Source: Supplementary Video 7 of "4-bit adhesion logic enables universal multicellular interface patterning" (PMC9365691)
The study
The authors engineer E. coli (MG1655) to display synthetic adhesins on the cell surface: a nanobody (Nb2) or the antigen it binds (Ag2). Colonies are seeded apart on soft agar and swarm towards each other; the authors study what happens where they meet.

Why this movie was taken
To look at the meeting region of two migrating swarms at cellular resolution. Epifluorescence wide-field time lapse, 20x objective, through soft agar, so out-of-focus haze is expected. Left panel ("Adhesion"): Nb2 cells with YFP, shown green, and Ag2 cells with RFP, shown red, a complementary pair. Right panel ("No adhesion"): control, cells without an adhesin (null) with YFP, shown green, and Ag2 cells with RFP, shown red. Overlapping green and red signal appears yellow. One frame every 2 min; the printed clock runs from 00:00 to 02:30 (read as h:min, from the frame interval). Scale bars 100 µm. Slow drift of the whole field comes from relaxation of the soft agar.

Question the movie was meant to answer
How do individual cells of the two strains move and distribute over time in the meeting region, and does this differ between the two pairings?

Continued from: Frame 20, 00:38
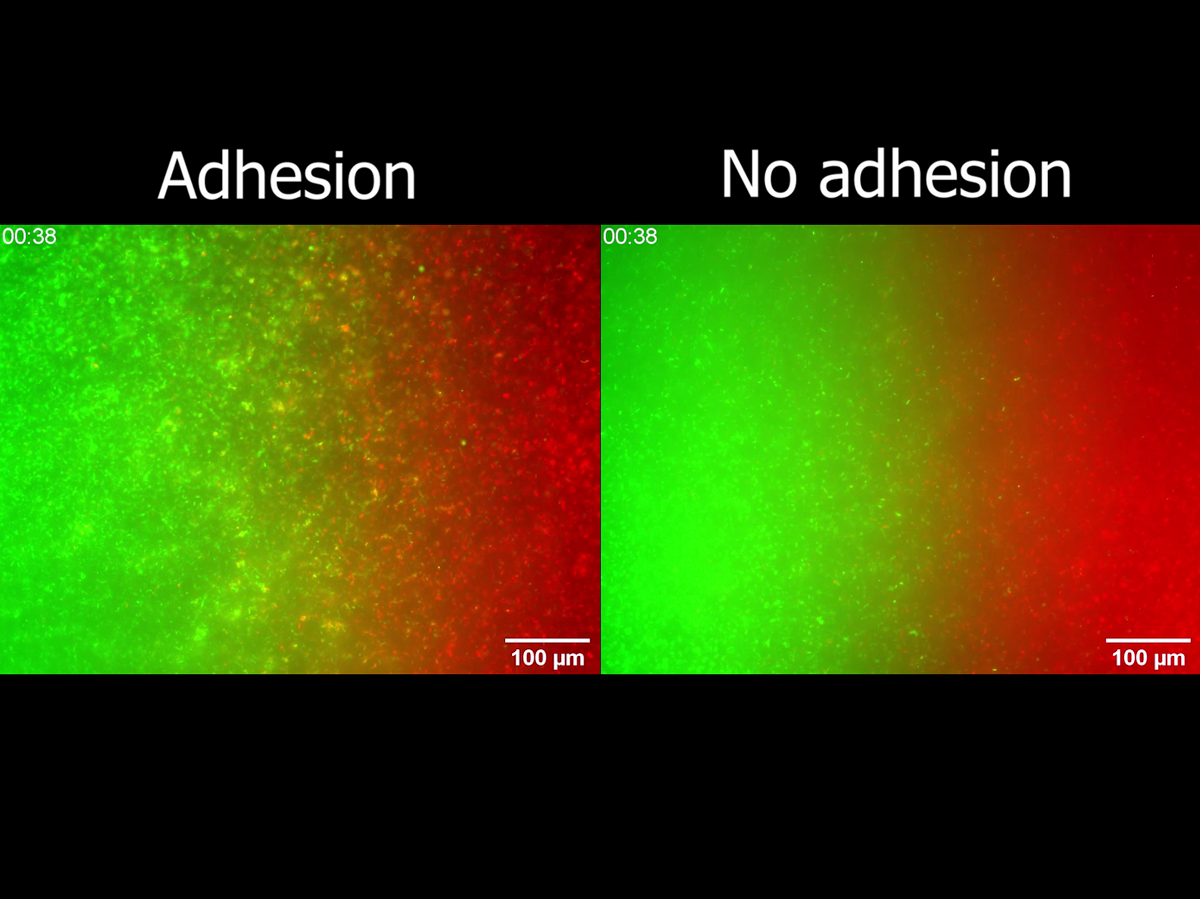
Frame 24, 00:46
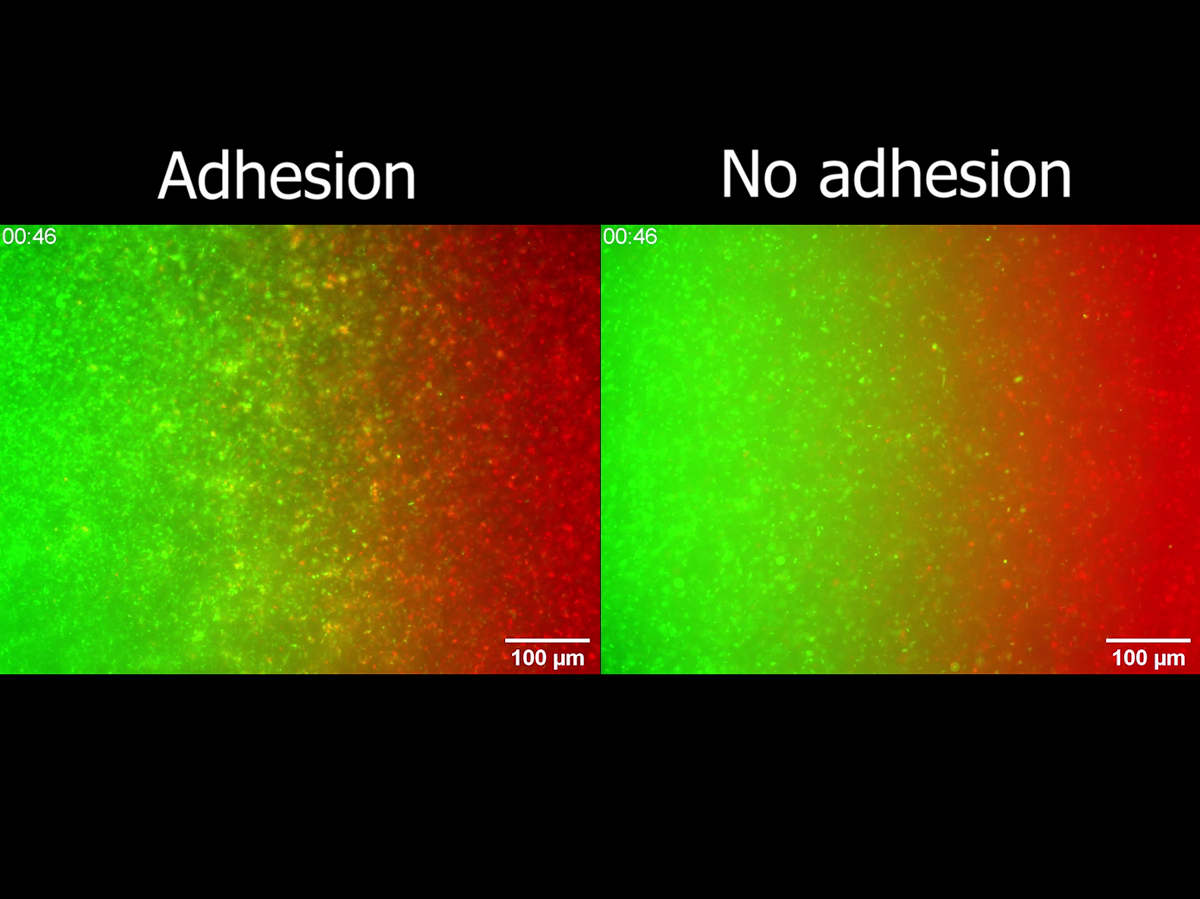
Newly arrived null and Ag2 cells now blend in the control: the dim strip between the swarms fills with both YFP and RFP, and the transition widens from about 270 to 370 µm in eight minutes. The haze is still strongest in the lower flanks at 00:40, then evens out, as expected if the dense bands have arrived and their cells now swim past one another untethered. Eight minutes is too short for much growth. Most rods are still redrawn every two minutes, with no lasting mixed clusters. By 00:46 many null cells appear as swollen discs and the lodged null body has softened in place, so a focus shift could exaggerate the filling.

Nb2 and Ag2 cells are building more mixed aggregates: bodies carrying both YFP and RFP cover about half as much again of the contact zone as at 00:36, with new spots between the older anchors. Sharper focus could contribute, but capture of arriving partners is the likelier cause, since null and Ag2 cells form no such two-strain spots. The older clusters hold position and the populations keep their sides.

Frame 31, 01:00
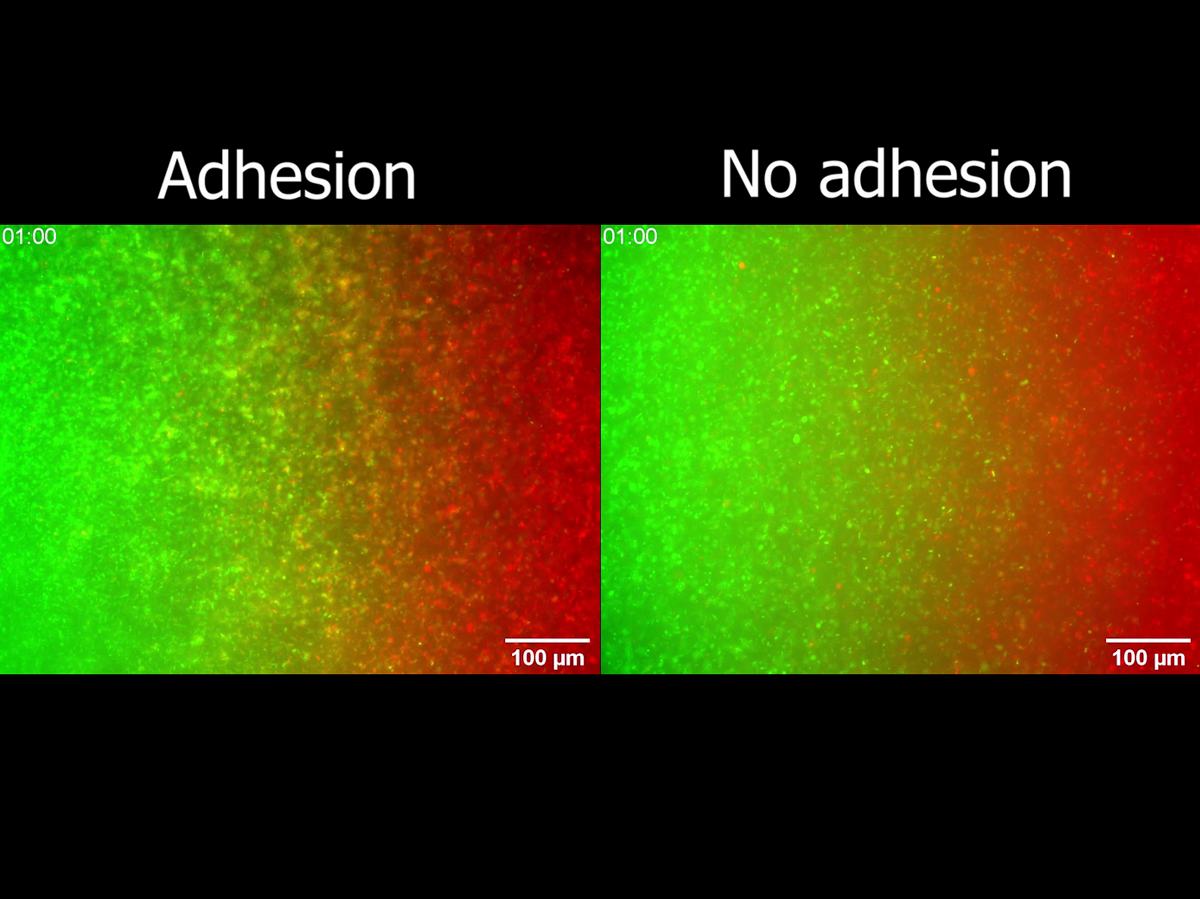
Null and Ag2 cells keep blending across the control's meeting region, and the mixing looks real. The overlap of YFP and RFP persists as focus alternates between sharp rods and swollen discs, and the transition widens from about 370 to 420 µm by 01:00, with Ag2 cells scattered among null cells and null rods on the Ag2 side. Untethered cells that run and turn in the gel's pores spread much like diffusing particles, so this pace is plausible. It is recovery more than new ground: the strains already overlapped across about 500 µm at 00:00, before unmixed cells came in from both sides. Division could raise density but would not by itself carry cells across. No lasting mixed clusters form.

Nb2 and Ag2 cells still occupy a narrower, clumped contact zone, about 360 µm across, where mixed clusters keep their places. Their texture coarsens and sharpens with focus, and mixed bodies cover about the same area as at 00:46, so I see no clear further growth. Beyond this zone the swarms keep their sides, probably because bonded cells stop there and may also slow or catch cells arriving behind them.

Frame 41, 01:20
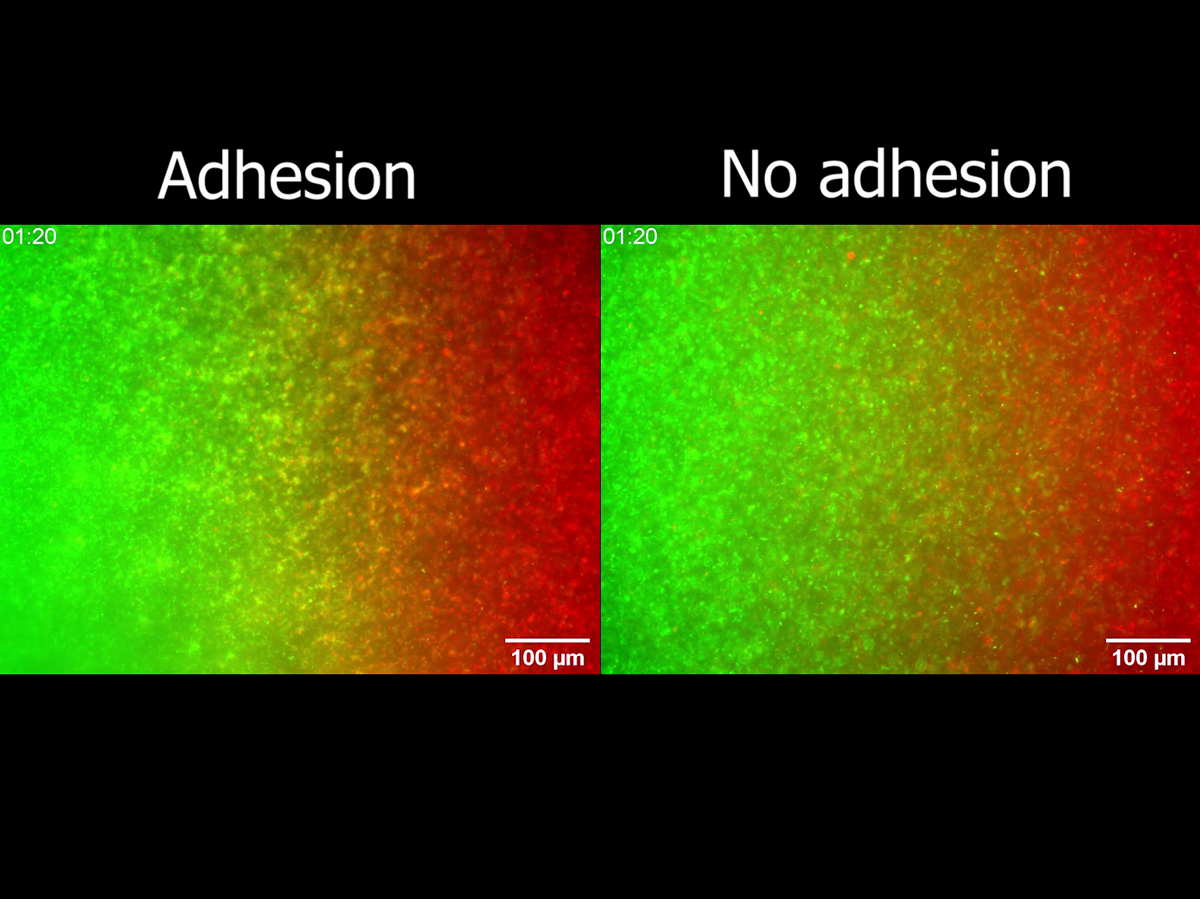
Null and Ag2 cells stay deeply interspersed in the control, but the transition is hardly broader than at 01:00, about 425 µm across. YFP-bearing rods and spots are scattered well into Ag2 territory; part of their apparent advance is slow drift of the gel, which carries the lodged null body the same way by about 15 µm. Focus still alternates, with rods crisper at 01:04 and 01:16 and more swollen at 01:10 and 01:20, but the overlap persists through both states, consistent with continued free swimming. The null side also looks more crowded and grainy by 01:20. Division could contribute over 20 minutes, but defocus coarsens the texture too, so I would not read this as clumping; most spots keep rearranging, and no lasting mixed clusters appear.

Nb2 and Ag2 cells are adding to their aggregates. Within the clumped band, YFP and RFP coincide more closely spot by spot than at 01:00, and mixed patches cover roughly a quarter more of the contact zone when judged at a coarse scale that discounts focus. Individual captures stay unresolved. The band keeps its breadth and place, but width is not what separates the pairings: Nb2-Ag2 overlap consists largely of fixed, two-strain bodies, while null and Ag2 cells overlap as separate cells.

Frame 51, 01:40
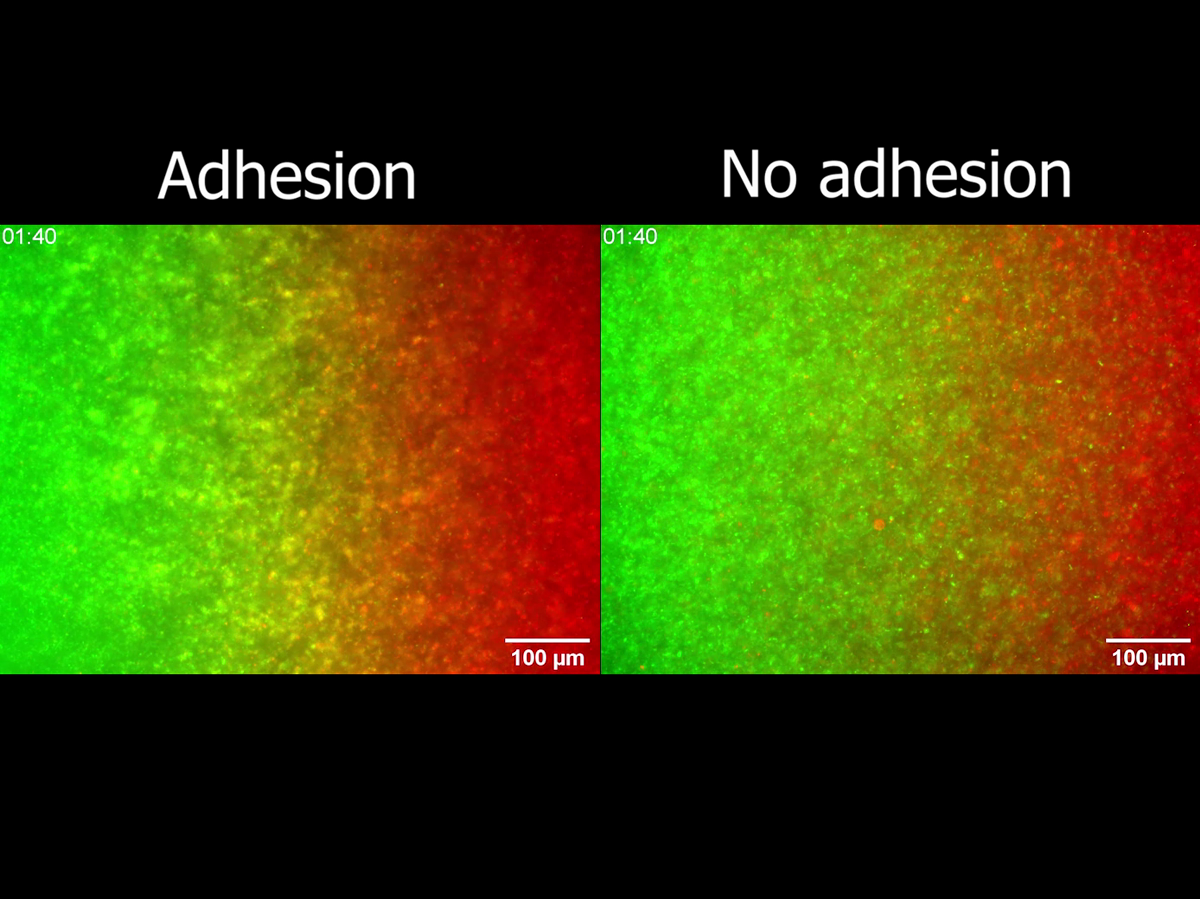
Null and Ag2 cells keep exchanging places in the control, but their mixed zone is now broad and changes little overall. Ag2 cells show as small RFP spots deep among null cells, and null rods are scattered through Ag2 territory. Most spots are redrawn between frames, so these cells probably still swim. Diffusion-like spreading would slow in this way as the gradient flattens, since the width grows only with the square root of time. A large RFP-bearing body near the middle at 01:40 was absent at 01:36, so it is more likely a defocused bright cell or small group drifting through than a growing aggregate.

Nb2 and Ag2 cells hold a clumped band in nearly the same place, with a steep fall into Ag2-dominated territory, and their aggregates are probably growing and merging. Coarse patches also appear among Nb2 cells at 01:30, soften by 01:36 and return at 01:40. Focus accounts for that flicker, but YFP and RFP now coincide more closely within patches, and the patches are coarser, than at 01:20. RFP grain among Nb2 cells is also stronger than at the start, as expected if Ag2 cells are being caught there. Bonding therefore still appears to limit crossing, though individual captures cannot be resolved.

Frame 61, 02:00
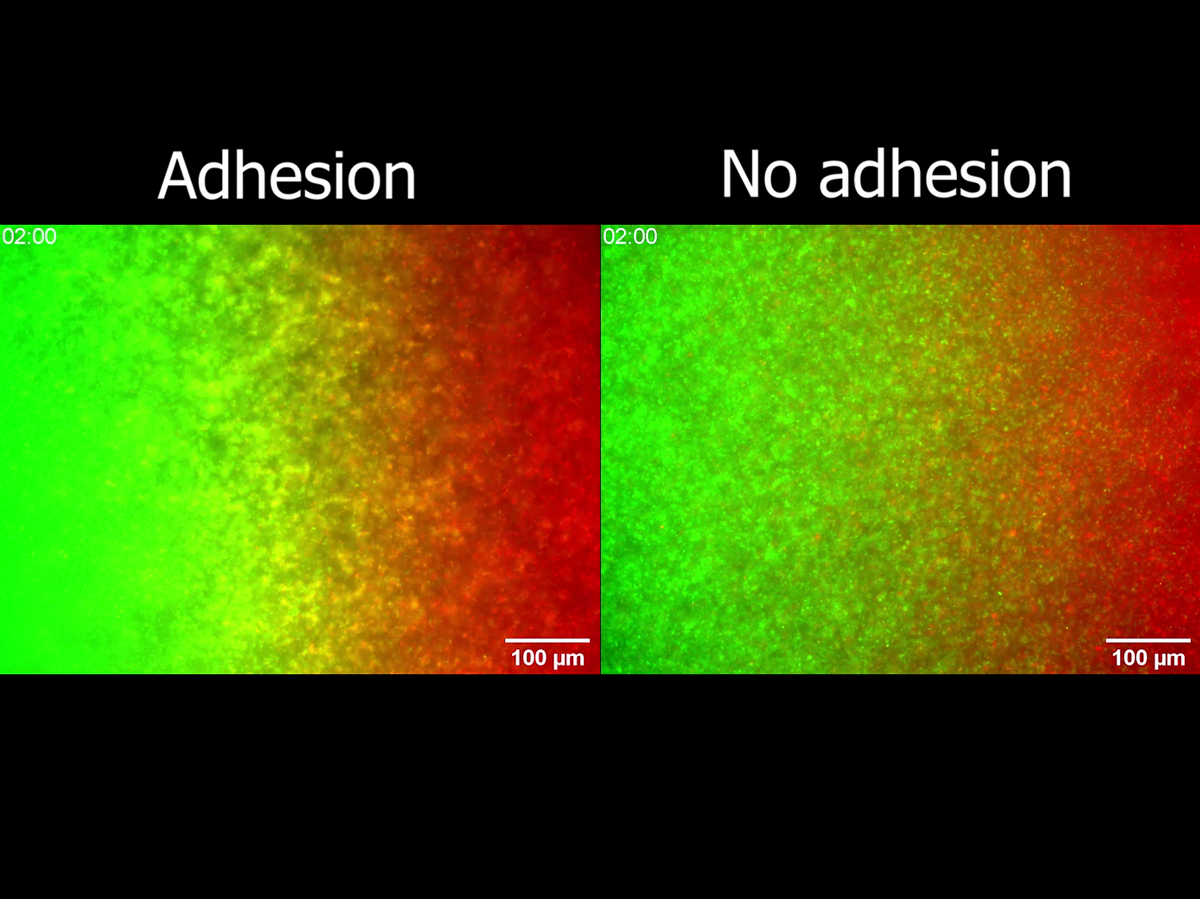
Nb2 and Ag2 cells are consolidating into a coarse network. The mixed band stays nearly in place, its patches joined into a mesh with dark gaps, and more of its fine pattern now holds still from frame to frame than at 01:20. That is expected if bonded cells bridge neighbouring clusters, although defocus may exaggerate the coarseness. Several patches among Nb2 cells also hold position until glare obscures them, so some are probably real aggregates.

From about 01:44 YFP strengthens until single spots in outer Nb2 territory are lost in glare by 02:00. This does not look like Nb2 cells piling up behind the band. Wherever the signal is not saturated, YFP rises by about a fifth, in the contact zone and well into the Ag2 flank alike, while RFP barely changes. A change in YFP exposure or display would do this; arrival or division of Nb2 cells could add to it, but saturation prevents estimating cell number.

Null and Ag2 cells remain broadly interspersed, with most spots still redrawn and no comparable brightening. Their coarser grain at 02:00 again looks like focus.

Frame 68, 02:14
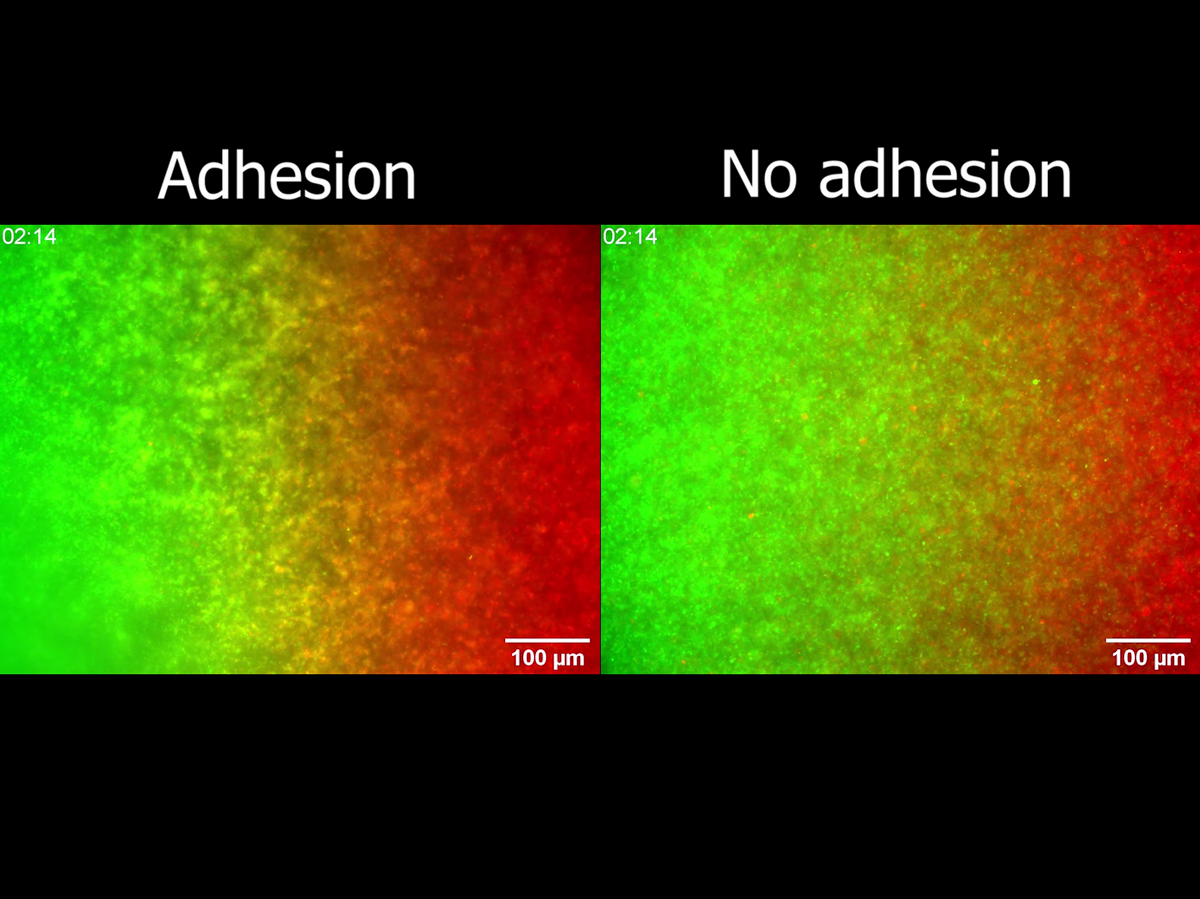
Nb2 and Ag2 aggregates show up as a mottled network reaching well into Nb2 territory once the YFP glare drops between 02:00 and 02:02. The haze and the patches' fine pattern lose about the same fifth of their YFP at once, while RFP hardly changes, so less YFP light is being collected or displayed; the cells have not dispersed or died.

Many patches keep their places to 02:14. Nb2 should not bind itself, and RFP among these patches follows YFP closely and is much stronger than at the start, so Ag2 cells probably act as bridges there; some purely YFP clumps can't be excluded. A bright RFP spot among Nb2 cells from 02:10 also shows that some Ag2 cells get that far. The band therefore seems less a sealed wall than a graded zone of trapping, still clumped and roughly stationary in the gel.

Null and Ag2 cells stay broadly interspersed as fine grains. Most spots of either strain come and go between frames and only a minority hold their place, without a lasting network, as expected of largely untethered swimmers.

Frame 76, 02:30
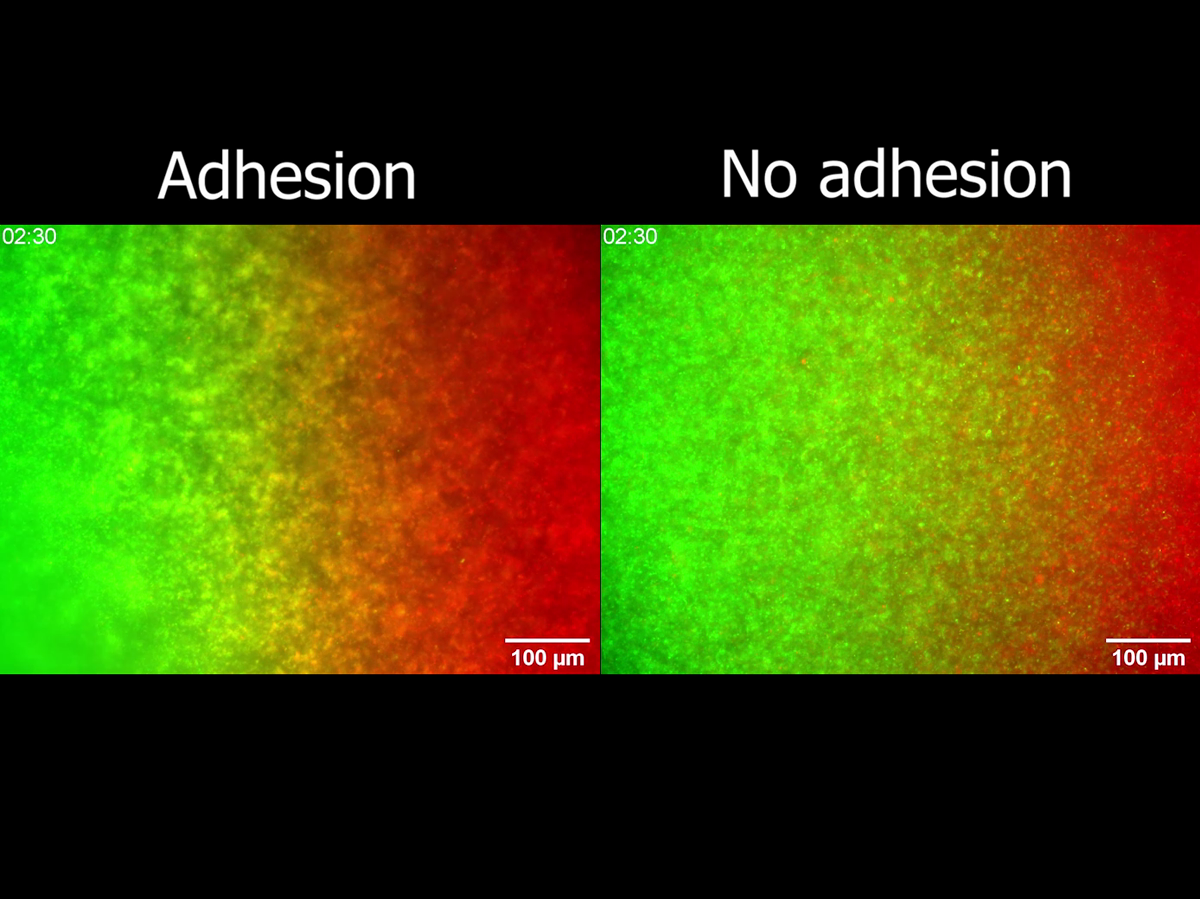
Nb2 and Ag2 cells end the movie locked into their mixed network. Over these 16 minutes nearly the whole pattern of patches and dark gaps keeps its place from frame to frame, merely softening by 02:30, probably through focus; what shift there is follows the slow drift of the gel. This stillness reaches into both flanks, somewhat less on the Ag2 side, where the fall into Ag2-dominated territory stays steep. Stable bonds would explain this, since cells held on several sides cannot swim apart, but the haze hides individual captures and cells still moving within the gaps.

Null and Ag2 cells stay a broad, fine-grained mixture whose spots mostly rearrange between frames. A few RFP-bearing spots among the null cells do persist: one is traceable from 02:14 to 02:30, carried about 17 µm toward the Ag2 side along with the gel, and another from 02:24 to 02:30. With no partner for Ag2, these are probably lodged or non-motile cells, and they do not nucleate clusters.

Taken together, the pairings differ as expected if adhesion converts free swimmers into a trapped, clumped population where the swarms meet.

